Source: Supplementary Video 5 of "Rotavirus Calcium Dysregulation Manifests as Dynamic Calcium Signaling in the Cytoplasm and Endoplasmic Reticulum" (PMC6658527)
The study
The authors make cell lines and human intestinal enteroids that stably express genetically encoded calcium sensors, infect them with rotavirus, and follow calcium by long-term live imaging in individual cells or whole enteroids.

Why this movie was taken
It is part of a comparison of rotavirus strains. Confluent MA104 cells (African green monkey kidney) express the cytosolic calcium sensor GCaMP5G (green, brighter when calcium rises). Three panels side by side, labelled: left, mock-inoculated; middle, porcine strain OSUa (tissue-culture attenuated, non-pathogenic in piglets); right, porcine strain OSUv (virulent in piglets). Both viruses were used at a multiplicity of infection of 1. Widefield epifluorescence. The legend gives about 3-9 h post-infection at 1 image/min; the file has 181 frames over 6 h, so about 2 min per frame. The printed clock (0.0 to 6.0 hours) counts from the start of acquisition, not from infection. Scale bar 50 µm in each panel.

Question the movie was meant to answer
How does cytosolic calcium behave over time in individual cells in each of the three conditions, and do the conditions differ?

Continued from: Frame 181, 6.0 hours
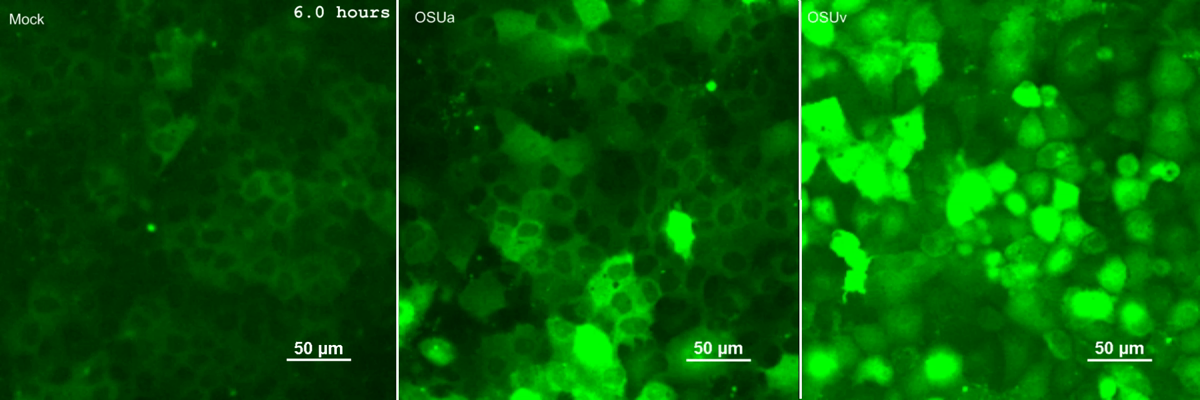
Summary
MA104 cells normally hold cytosolic calcium low with plasma-membrane and SERCA pumps; rotavirus NSP4 is known to leak ER calcium and trigger store-operated entry. Mock cells stayed near rest for the whole recording (about 3-9 h post-infection), apart from rare, modest, one-sample brightenings of a few cells (1.2 and 1.6 h). OSUv-infected cells flared by 0.3 h, fired as a group over 100 µm wide at 0.6 h, and from 0.8 h surged in groups of up to dozens that usually recovered within minutes, so clearance still worked. OSUa cells showed small flares until group surges began at 1.8 h; at 2.6 h one covered a third of the field, and by 4.6-5.8 h several territories fired at irregular intervals of about 4-20 min. Infected trigger cells probably release a messenger, perhaps ADP: in other rotavirus work, ADP acting on P2Y1 carries such waves (PMC7891116) and needs IP3 receptors (PMC10790754). From about 2.3-2.9 h, more OSUv cells stayed bright between surges; some fragmented from 3.1 h, and many were rounded by 6.0 h, while most OSUa cells still recovered.

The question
The movie answers this partly. Cytosolic calcium in infected cells rises as repeated discrete transients, many shared between neighbours, rather than one steady climb; some OSUv cells later add sustained elevation. Over six hours a roughly cell-sized patch rises by over 30% about 30 times in OSUv, 11 in OSUa and less than 0.1 in mock; OSUv is probably undercounted once its baseline is raised. The strains clearly differ in this movie: OSUv surges earlier (1.2 h, when OSUa is almost quiet) and ends with about a quarter of its area persistently bright, against under 2% in OSUa (6.0 h). They do not differ in maximal reach, since OSUa forms comparable surges (2.6 and 2.9 h), and OSUa is still becoming more active at the end. Later work at low dose, with more fields, also found about four times more waves, starting earlier, with OSUv than OSUa (PMC11740935). Even so, in the same study's reporter movie (Supplementary Video 4), fields with more infected cells become active earlier and stay brighter with one virus. One field per strain, no infection marker, saturation and 2-min sampling therefore leave open how much here is virulence, unequal infection or timing, and prevent reliable amplitude measurements.

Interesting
1. Surges recur in nearly fixed territories, notably OSUa's right side (2.4-4.9 h), whose footprint repeats almost cell for cell at 3.6-3.7 h but keeps no regular rhythm. A persistent trigger cell probably sets each one; recurrence is certain, the trigger inferred. Faster imaging with an infection reporter, apyrase, a P2Y1 blocker or a gap-junction blocker would separate released ADP from coupling.

2. Many late OSUv cells lose the dark nuclear outline still visible in mock (6.0 h). Sensor might enter nuclei as their permeability barrier fails, but rounding and out-of-focus light could produce the same appearance, so I am unsure. Confocal imaging with a nuclear marker and an inert fluorescent protein would test this.

3. Some bright OSUv cells fragment into blebs within minutes (3.1, 3.7, 5.2 and 5.4 h) while many neighbours survive repeated surges. Sustained calcium may be more harmful than brief transients. The blebbing is clear; the cause is not. Tracking calcium duration alongside caspase and membrane-permeability dyes, with and without calcium buffering, would test it.

